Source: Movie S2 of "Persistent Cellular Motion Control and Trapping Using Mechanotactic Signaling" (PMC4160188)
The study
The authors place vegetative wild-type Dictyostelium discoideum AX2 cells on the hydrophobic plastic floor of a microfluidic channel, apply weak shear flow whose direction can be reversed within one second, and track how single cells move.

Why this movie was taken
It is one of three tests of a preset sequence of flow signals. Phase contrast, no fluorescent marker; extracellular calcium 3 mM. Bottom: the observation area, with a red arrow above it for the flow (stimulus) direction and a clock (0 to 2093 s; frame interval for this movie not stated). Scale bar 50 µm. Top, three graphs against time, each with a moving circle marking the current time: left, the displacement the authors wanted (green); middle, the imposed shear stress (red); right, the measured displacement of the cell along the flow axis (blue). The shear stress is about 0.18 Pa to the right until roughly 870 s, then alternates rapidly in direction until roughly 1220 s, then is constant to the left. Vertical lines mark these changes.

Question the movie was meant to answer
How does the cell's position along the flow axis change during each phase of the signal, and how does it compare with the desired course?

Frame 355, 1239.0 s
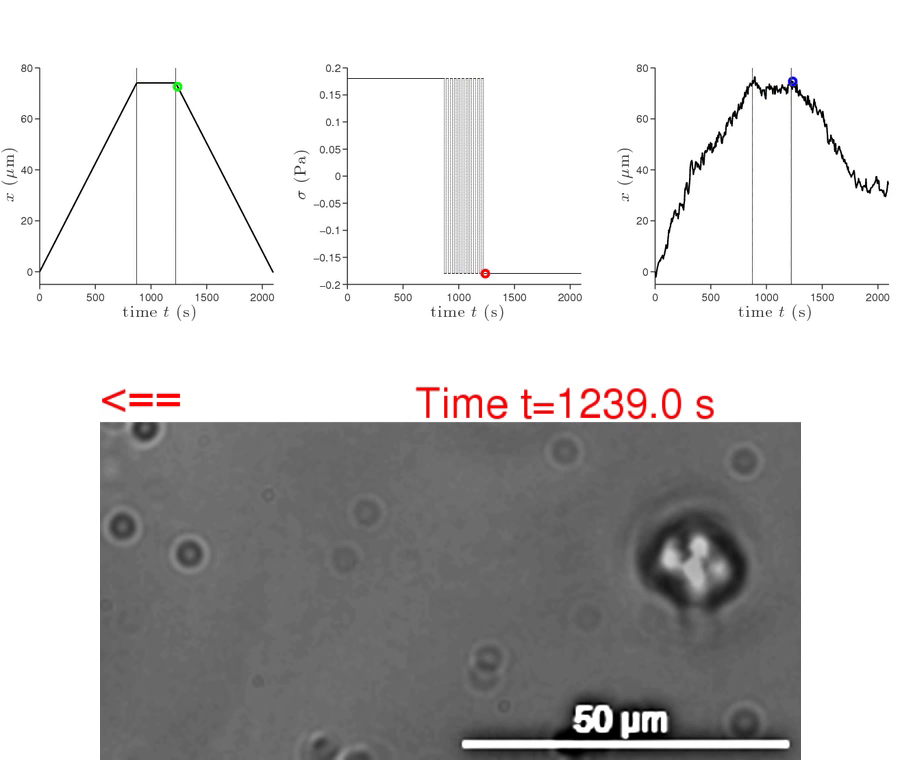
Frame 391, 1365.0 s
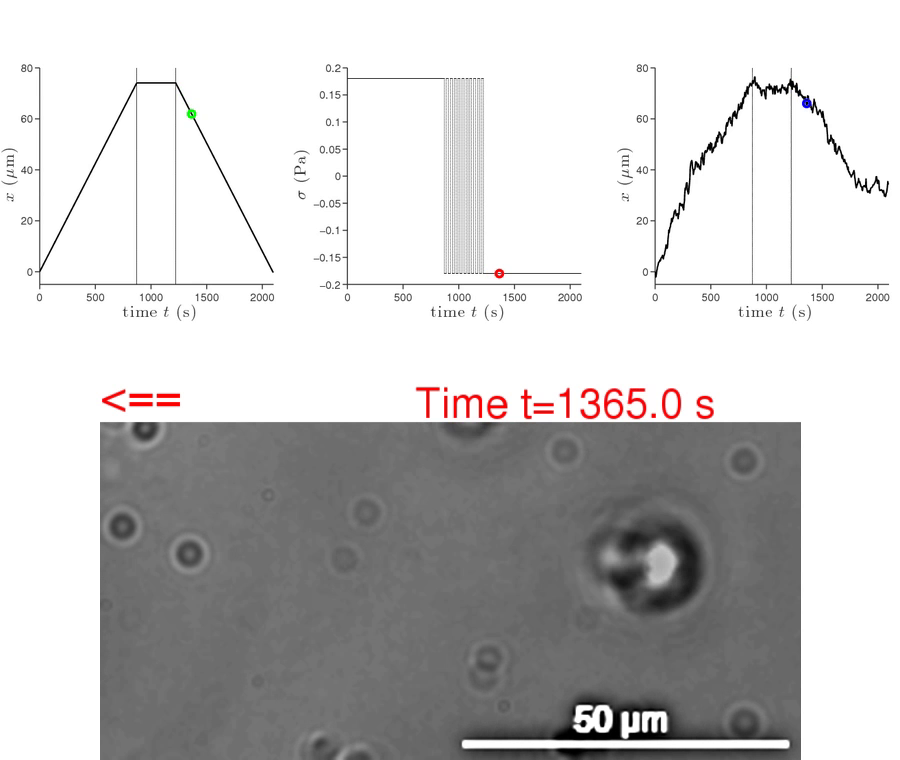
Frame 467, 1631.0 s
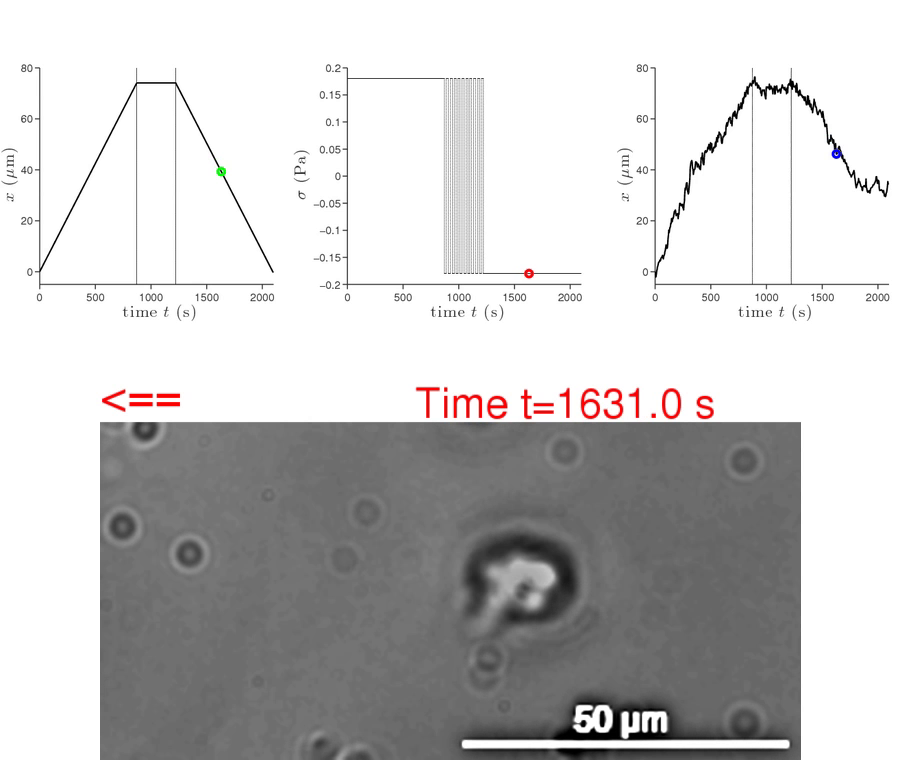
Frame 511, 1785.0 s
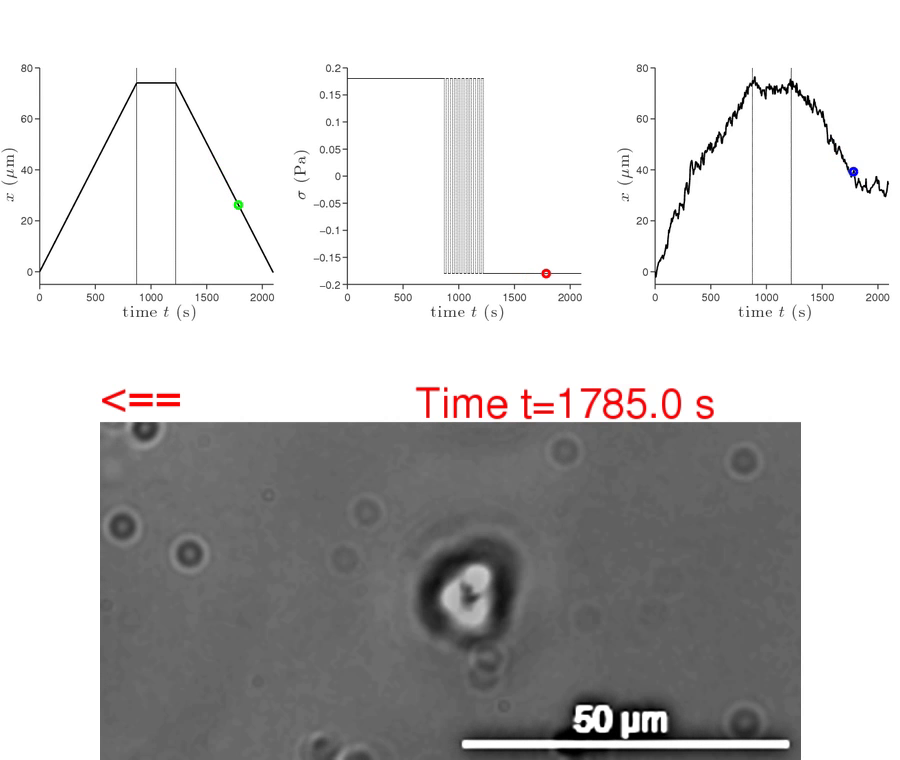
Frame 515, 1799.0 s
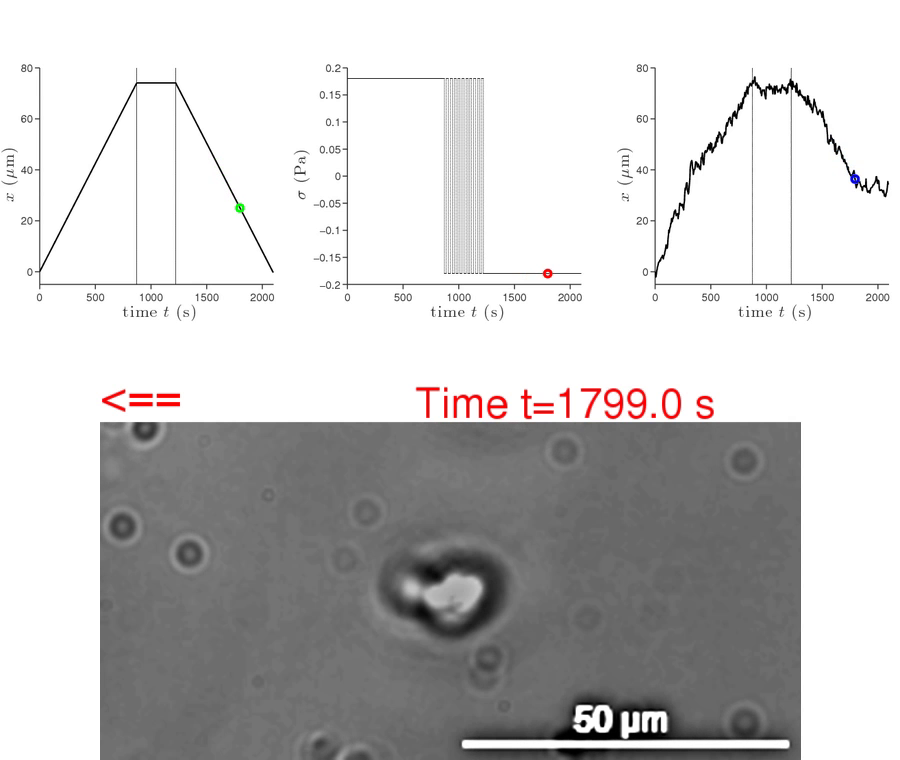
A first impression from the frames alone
Flow guidance fades while protrusion continues, ending in shifts against the flow. Seen: displacement falls to about 32 µm by 1918 s, then stays at 30–37 µm while shear remains constant. The cell still makes fronts, including a pseudopod of about 10 µm at 2058–2072 s. At 1928–1974 s the whole body moves about 2–2.5 µm upstream, which drag alone cannot produce. Inference: protrusion is intact, but its coupling to flow direction or to the substrate has weakened. Possible causes are adaptation of shear sensing, weaker grip, history of reversals, or slow decline of the cell. The companion movies, as recorded in the notes, also fade late, including during rightward flow, so flow direction alone is unlikely to be the cause.

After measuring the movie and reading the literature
Amoebae stop following flow after half an hour
After about half an hour, most of the five filmed amoebae largely stopped drifting with a steady flow, and their crawling and arm-making also slowed, which fits a general decline at least as well as a loss of flow sensing.

No test in these movies can give the cause: there is no no-flow, constant-flow or light control. What can be checked is whether the fade is real, whether it repeats, and whether protrusion survives it.

It is real in S2. The cell should have returned to its start, but in its final 250 s it drifted along the flow at 0.34 µm/min against a median of 4.31 before. Debris near the cell's path stayed still and in focus. Between 1925 and 1971 s centroid, both sides and the deepest body point moved 2.4-2.75 µm upstream. This is one event in one cell, and the cell moved 3.5 µm sideways during the same late period. It still had one brisk downstream spell near 2031 s.

It repeats, with exceptions. The final stretch is slower than anything earlier in 2 of 5 cells, among the slowest 4-7% in 2 more, and unremarkable in 1. The five cells come from only three fields. Early stalls just as deep occur in S1. In S3, a return to rightward flow gave 1.48 µm/min and then none, where the first gave 7.37, so the direction of flow is not the cause.

The first reader inferred intact protrusion with weakened coupling. That holds only in part. S2 goes on making pseudopods, 1.40 per min against 1.80 just before, still mostly downstream or sideways (4/3/0). But motility drops too: late path speed is below that of the first phase in 5 of 5 cells, and pseudopods become scarcer in 3 of 4 measurable cells, most strongly in S3. My earlier estimate that S2 kept its path speed did not survive a second window. Guidance also weakens: net over path falls to 0.00-0.22 in all five, while late pseudopods point downstream in 7 of 14 against 94 of 148 earlier, a small difference. A general decline is therefore the simplest account, at about even odds. The authors limited samples to 40 min because of light and imaged in buffer, but S2 fades before 40 min, and one S1 cell shows little loss of contour activity. Clock time and time in phase are not separated, so adaptation and plain pauses stay open.

The paper plots all these curves in Figs 1C and S4c and reports a milder slowdown within six minutes, without discussing the late shortfall. Cells ceasing migration under shear were later described elsewhere; electric-field guidance holds for 30 min. What remains is a caveat for the claim of persistent control, for these five cells, rather than a new behaviour.

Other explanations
1. Adaptation or loss of shear guidance, about 18%. For: net/path falls in 5 of 5 cells; pooled late pseudopods point downstream 7 of 14, against 94 of 148 earlier in constant flow (4 cells, summed). Against: that difference is small; S2 late is 3 downstream, 1 side, 0 upstream or 4/3/0; motility falls too; fresh reversal in S3 does little. Needs constant-flow and recovery tests: not available.
2. Ordinary fluctuation, about 20%. For: 1 of 5 cells ends no slower than its own past; early stalls of 0.04, 0.36, 0.28 µm/min in S1; three cells share a field, so 3 independent fields. Against: 2 of 5 cells never as slow before; trend keeps its sign leaving out any cell.
3. Weaker grip or front-to-rear coupling, about 6%. S2 fronts retract without pulling the body; contact and traction not measured.
4. Real flow below the programmed value, about 5%. Late slowing shared by the S1 cells would fit; flow is not visible.
5. Local obstacle or stage artefact, about 1%. Debris still; S1 cells slow at different places.

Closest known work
Nearest: PMC4160188 (source, opened): same cells, fade plotted (Figs 1C, S4c), not discussed. Left as new: only the measurement that the fade includes slower paths and fewer pseudopods.
PMC11592243 (passages opened): over 40 min of shear, DH1-10 cells first extend pseudopods, then cease migration, round up and detach. Same: migration ceases under steady shear. Differs: strain, device, ends in detachment, no reversals.
PMC8415421 (passages opened): wild-type cells crawl upstream at 6 and 12 dyn/cm2 and lose direction by 17; tracked 18 min and averaged. Same: upstream crawling is possible. Differs: not a late change.
PMC3919814 (passages opened): pkd2-null cells lose flow directionality. Differs: genetic.
PMC6679393 (passages opened): in electric fields directedness and speed stay at maximum through a 30-min exposure. Differs: cue; shows no obligatory fade by then.
PMC8718804 (abstract only): light alters motility of a mammalian line.

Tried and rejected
Preserved path speed in S2 was kept in my first draft; a different window gave a drop from 6.1 to 3.3 µm/min, so the claim is withdrawn.
First pseudopod detector measured the obvious 2058-2072 s pseudopod as 2-3 µm; its counts were discarded (an earlier run, a check, gave no output). The replacement finds it at 8.8 µm.
First segmentation of S1 and S3 had wrong crop and scale; redone. S1 cell 2 runs under the scale bar late (area 94 instead of about 230 µm2), so its late shape counts are not used; for S1 the plotted curves were digitised (r = 0.997 with my track for cell 0).
Direction of gained contour area was not used as evidence of guidance because translation biases it.
No further open-access paper on a shear-guidance fade was found; the search covers PMC titles and abstracts only.

